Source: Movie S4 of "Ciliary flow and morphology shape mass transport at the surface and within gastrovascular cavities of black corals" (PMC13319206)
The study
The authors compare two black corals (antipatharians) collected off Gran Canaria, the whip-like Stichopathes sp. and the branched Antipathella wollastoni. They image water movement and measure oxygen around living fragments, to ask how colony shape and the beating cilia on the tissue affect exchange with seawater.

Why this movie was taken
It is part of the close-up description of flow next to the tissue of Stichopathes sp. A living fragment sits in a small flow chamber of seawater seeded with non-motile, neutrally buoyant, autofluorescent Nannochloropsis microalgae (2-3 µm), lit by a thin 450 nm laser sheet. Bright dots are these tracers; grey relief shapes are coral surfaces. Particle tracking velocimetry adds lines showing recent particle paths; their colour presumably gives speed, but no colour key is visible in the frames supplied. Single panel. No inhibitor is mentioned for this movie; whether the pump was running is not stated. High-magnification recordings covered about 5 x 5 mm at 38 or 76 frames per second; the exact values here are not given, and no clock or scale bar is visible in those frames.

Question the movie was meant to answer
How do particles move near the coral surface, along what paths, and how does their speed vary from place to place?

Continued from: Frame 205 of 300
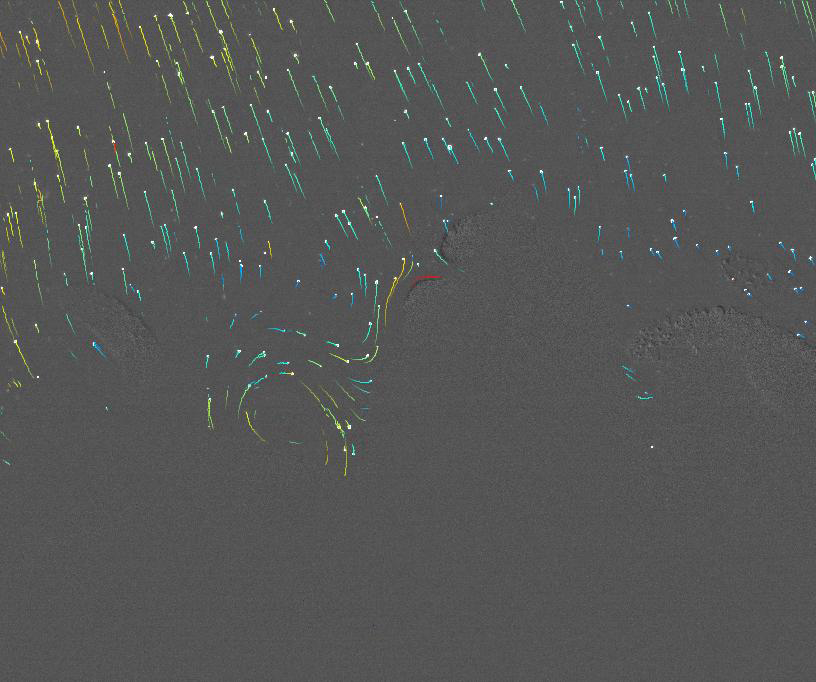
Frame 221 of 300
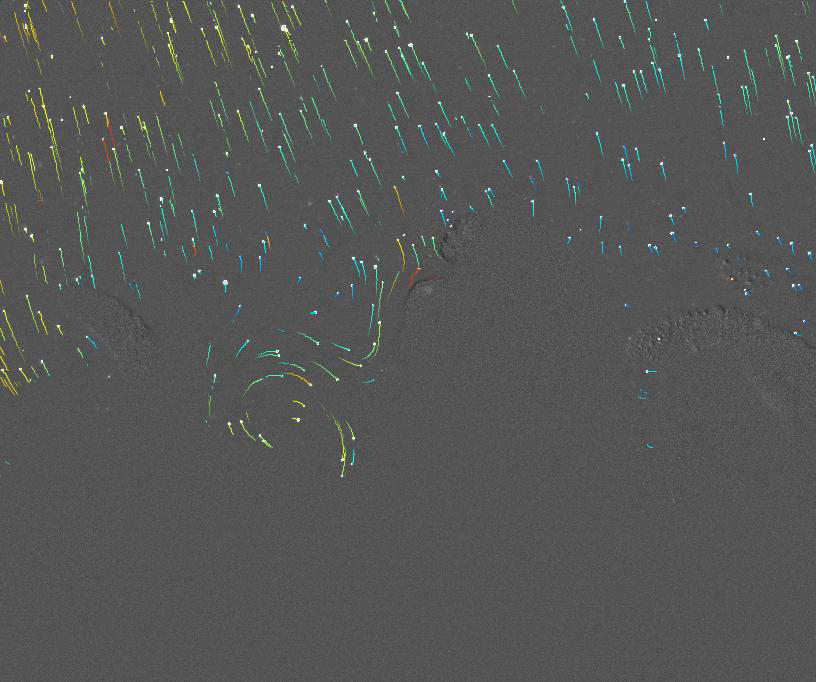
The mound keeps lifting water from the recess mouth and turning it at the shoulder, but the split there depends on more than closeness to the tissue. A wall-side alga rounds the bend and is now heading outward, above the fading track of the one that entered the notch. Small differences in distance from the cilia, or position across the light sheet, may decide the route. Several algae off the notch also move outward, so water near its mouth is probably flushed rather than trapped.

In the eddy, algae pass beneath the centre and start up the smooth projection's side, strengthening the case that inner water recirculates; the outermost descending water is still not seen returning. Above the recess, a large bright particle barely advances, marking slow water between eddy and drift.

In the outer drift, a track coded as very fast does not outrun its neighbours, so speed gradients I read from coding alone deserve less confidence.

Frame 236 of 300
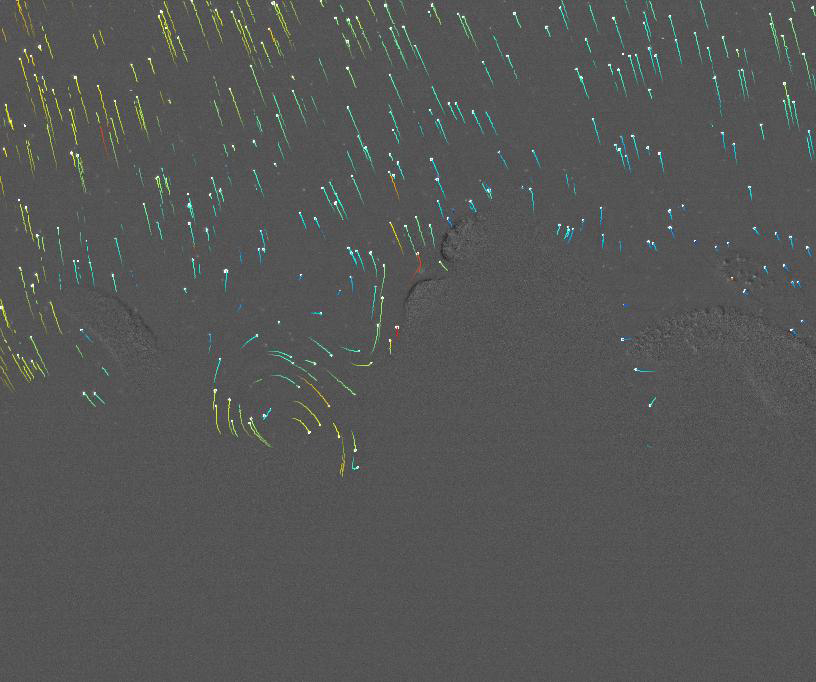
The mound now gives better evidence for a wall-driven stream, because it rests on movement rather than speed coding. Late in the interval, two algae appear closer to the epidermis than the established stream and climb the lower flank roughly twice as fast as those just outside. That fits upward-beating cilia and answers part of my concern about the coding, although they are followed for only a few frames. At the notch, the wall-side alga keeps edging outward, but slowly despite its fast coding, and another moves out from deeper between the lobes, supporting flushing there.

In the recess, several algae rise almost abreast on the smooth projection's side, so the eddy's return limb is well supplied. The outermost descending water is still lost from view at depth.

Outside the smooth projection's base, two algae move outward together at about two-thirds of the speed of those farther away, while others closer to the projection move at half speed or less. This fits drag near that wall and water drawn from deeper along the colony. The oblique drift is otherwise unchanged.

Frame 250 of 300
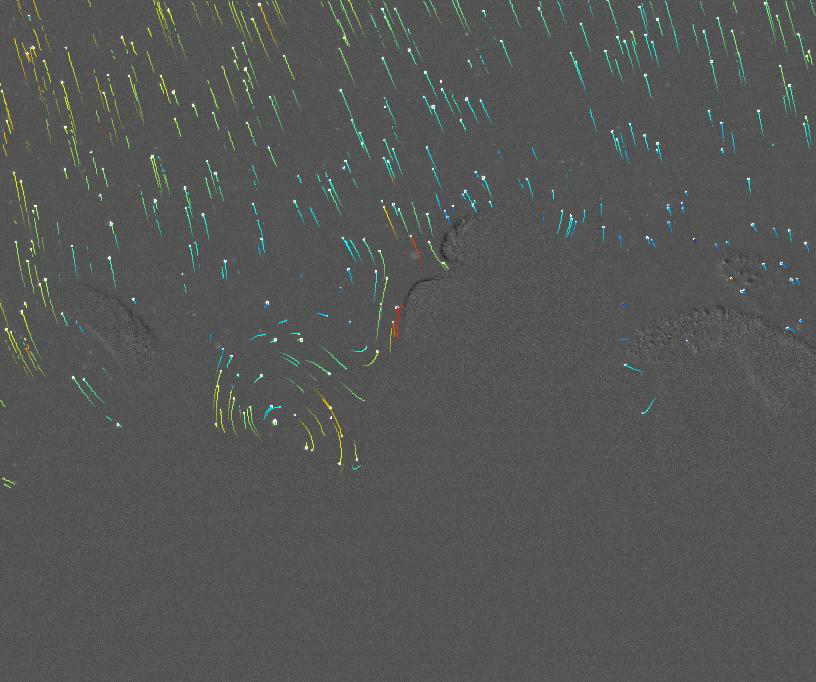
The mound's surface stream is renewed, and the speed gradient on its flank holds. The leading wall alga rises more than twice as fast as its outer neighbours and is still moving quickly when it is lost close to the tissue below the shoulder. The next one passes the same stretch without slowing, so the broken track points to escape from view, not a drop in ciliary drive. A third follows close behind. At the notch, algae still edge outward, supporting flushing there.

Outside the smooth projection's base, the two slower algae continue outward and a third now follows from deeper beneath it. This strengthens the case that the drift draws on deeper water. That supply could include water leaving the eddy, but no alga links the two.

The eddy's core alga traces a slow, tight arc in the same rotation as the faster outer ring, so the inner water turns too. Beside the knobbly projection, one alga drifts toward the mound while a lower one also sinks, suggesting some water enters that gap.

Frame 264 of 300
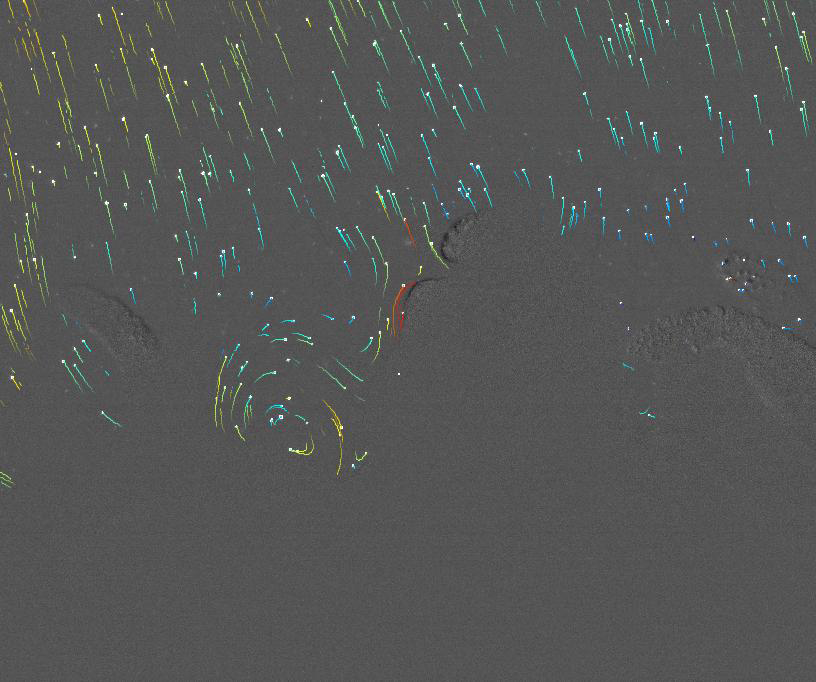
The mound's epidermis keeps driving its fast surface layer. A second wall-side alga has followed the one whose track was lost, bending with the tissue at the shoulder, and another close behind climbs about twice as far as its neighbour just outside. Transport toward the shoulder therefore persists. A short outward track appears just beyond, possibly the lost leader back in view, but its identity isn't followed.

Within the notch, an alga near the tissue moves clearly outward along the upper lobe, and one ahead of it also advances. This strengthens the case for flushing.

Deep in the recess, an alga between the descending limb and the mound sinks, then hooks up toward the mound. Seeing this reversal supports an upward current near that wall opposing the limb, though geometry could also turn it. Closer to the eddy's core, another alga passes beneath the centre toward the smooth projection, again showing inner recirculation; the deepest outer alga is lost. The outer drift is essentially unchanged.

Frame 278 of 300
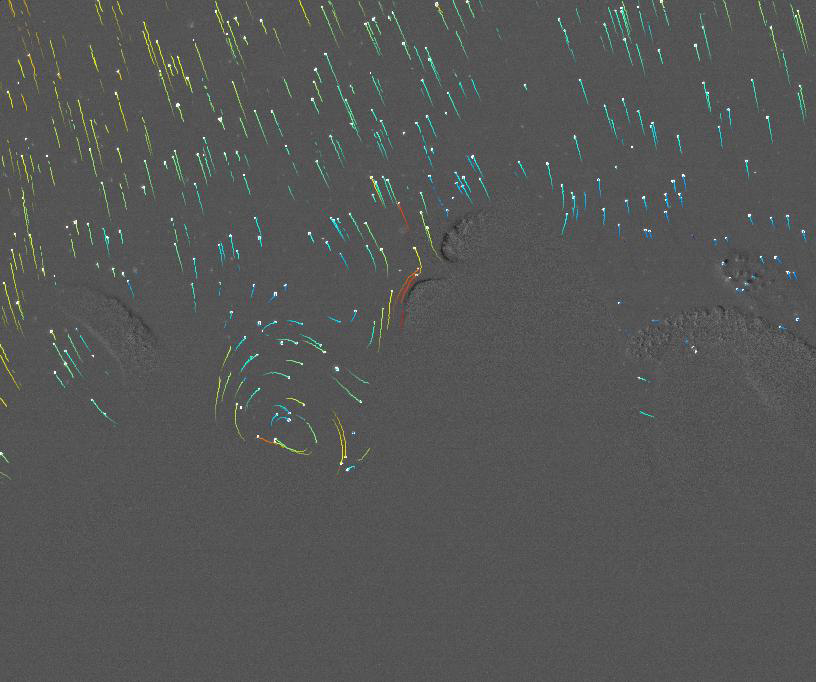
The mound's ciliary stream seems to lose speed at the notch entrance. The two wall-side algae climb to the shoulder and end almost side by side, with the follower covering nearly twice the leader's distance. A follower closing on its leader is better evidence of slowing than a fading track, though the two may ride at different depths in the light sheet. Cilia may push less effectively there, or the stream may spread as it turns. Just beyond, the short track from the last note lengthens outward, and algae along the upper lobe also keep leaving, so the slowed water need not be trapped.

In the eddy, algae again pass beneath the centre toward the smooth projection, and one there has begun rising, so recirculation persists. The outer descending alga sinks deeper without a visible return.

Several algae appear near the smooth projection's tip without preceding paths, probably entering the light sheet, which suggests flow across it. The outer drift is otherwise steady.

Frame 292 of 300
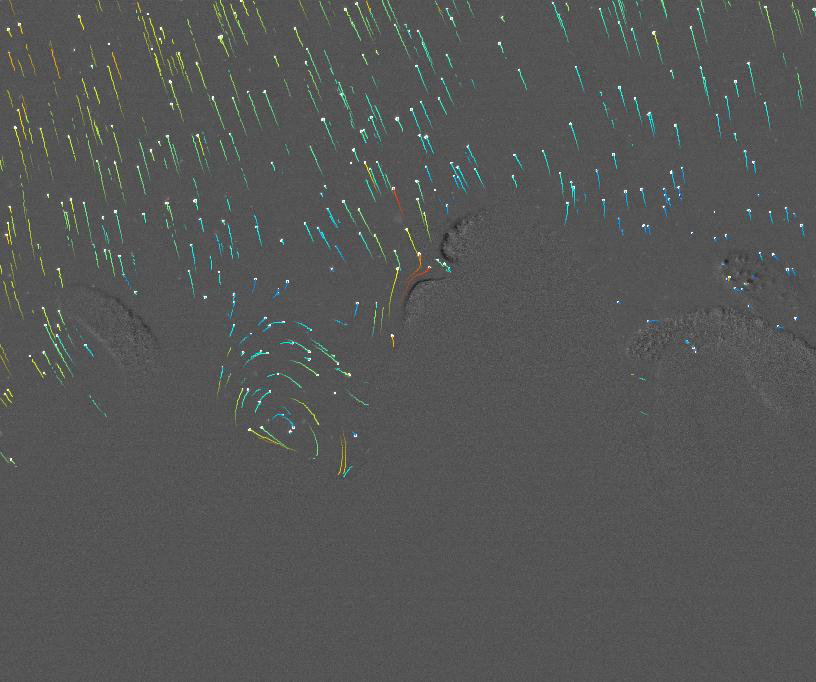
The mound's ciliary stream does slow at the notch entrance. Of the two wall-side algae that ended side by side, one now points toward the notch at reduced speed, its route not yet settled, while the other turns outward behind an alga already leaving. Both cover less ground than a neighbour farther from the tissue, which keeps climbing the flank, so the slowing no longer rests on their closing distance alone. Water probably decelerates where the stream leaves the curved wall, and a slight offset, perhaps in depth, could decide where each alga goes. Algae just inside the notch move out slowly, so water there is sluggish but not stagnant. A new fast alga appears at the foot of the flank, so the supply persists.

In the eddy, two algae that passed beneath the centre now rise on the smooth projection's side, again supporting inner recirculation. The outermost descending algae are lost at depth, leaving that loop's closure and the motor unresolved. The outer drift is essentially unchanged.

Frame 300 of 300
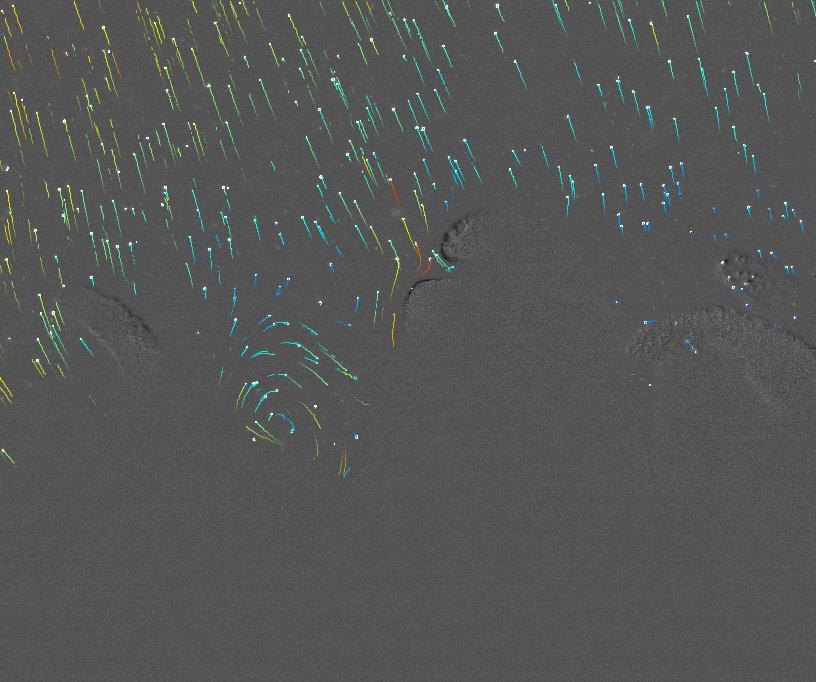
The mound's surface stream ends the movie still running, and for these algae the notch entrance is a turning point. The wall-side alga that had pointed toward the notch hooks round and moves outward behind the other, and algae just inside the notch also keep leaving. Both wall-side algae have lost the speed they had on the flank and now move no faster than the neighbours farther out that bend from the flank into the drift. The newcomer at the flank's foot climbs about twice as fast as any of these, so the supply continues.

The eddy keeps its rotation around a slow core, and the oblique drift is unchanged. Overall, the polyp combines fast wall flow, a recirculating recess and slower sheltered water. Upward-beating cilia remain the best explanation for the flank stream, and such currents could stir the layer through which oxygen diffuses. However, no beat or oxygen is seen, and neither the eddy's motor nor the drift's source is identified.

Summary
A Stichopathes polyp sits in water whose movement differs from one part of its surface to the next. Its projections make no sweep, but their relief fades and returns with reversed edges, so the tissue, or its framing, shifts slightly and very slowly. Along the mound's flank, algae closest to the epidermis climb about three times as fast as those a short way outside (frames 40-75, 155, 171, 236-264). Friction alone would make them slowest, so upward-beating cilia probably drive this stream, which draws water from the recess mouth. The stream loses half its speed or more at the shoulder (123, 155, 188, 278-300). Some algae bend into the notch (92, 123, 188), others join the outer drift (138-171, 205). Algae leave the notch along its upper lobe both early (40) and late (205-300), so water there is at least partly flushed.

In the recess, an eddy keeps one sense of rotation from frame 20 to 300 around a slow core. Inner water passes beneath the centre and rises again (171, 188, 221, 292), while the outermost descending algae are lost at depth. Outside, a steady oblique drift leaves the polyp. In the stony coral Porites, cilia-driven vortices stirred the lower boundary layer and softened oxygen extremes at the tissue, although a gain in oxygen flux in the dark was not clear (PMC7200650). Similar stirring is plausible here, but oxygen isn't measured.

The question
The movie answers this partly. The paths are clear: a curved stream along the mound (92, 171), a recirculating eddy (20-300), sideways flow toward the mound in the gap beside the knobbly projection (92, 171) and nearly parallel outward drift. Relative speeds are fairly clear too. Taking the wall stream as 1, the eddy's descending limb and the drift on the smooth projection's side run at about 0.6, the eddy's rising limb at about 0.5, the drift above the knobbly side at about 0.3, the knobbly gap at about 0.2, the eddy's core below 0.2 and water just above the knobbly projection below 0.1. Speed coding follows movement overall, but each track largely keeps one value, so slowing along a path shows only in displacement. Without a scale, colour key or clock, absolute speeds are unavailable. Cilia aren't resolved, pump state is unknown, and one light sheet misses movement across it.

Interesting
1. The mound has a fast wall stream, and a weaker rise in speed toward its far shoulder, whereas algae beside the smooth projection's outer edge lag those farther out (75, 108, 205). Ciliary drive may be patchy, with specialised pumping epidermis. Confidence is high for the flow contrast and low for its cause. High-speed imaging of cilia, electron microscopy of both surfaces and reversible ciliary arrest, with the pump off, would test it.

2. The eddy's descending limb runs opposite to slower water rising beside the mound (75, 264), and the loop runs faster along its floor and beside the smooth projection than across its open top. Its motor may therefore lie on those lower walls or outside the sheet, and the recess could hold and mix water or particles. Confidence is high for persistent rotation and low for the motor. Volumetric tracking, dye washout and oxygen microprofiles would test motor, exchange and oxygen supply.

3. Wall-side algae slow and often turn at the notch entrance (155, 278-300), while others pass in and come out along the opposite lobe. This could be a site of particle encounter or waste release, although no capture was seen and no single alga was followed through. Confidence is high for slowing and low for function. Three-dimensional tracking with food and inert particles, alongside mucus staining, would test it.

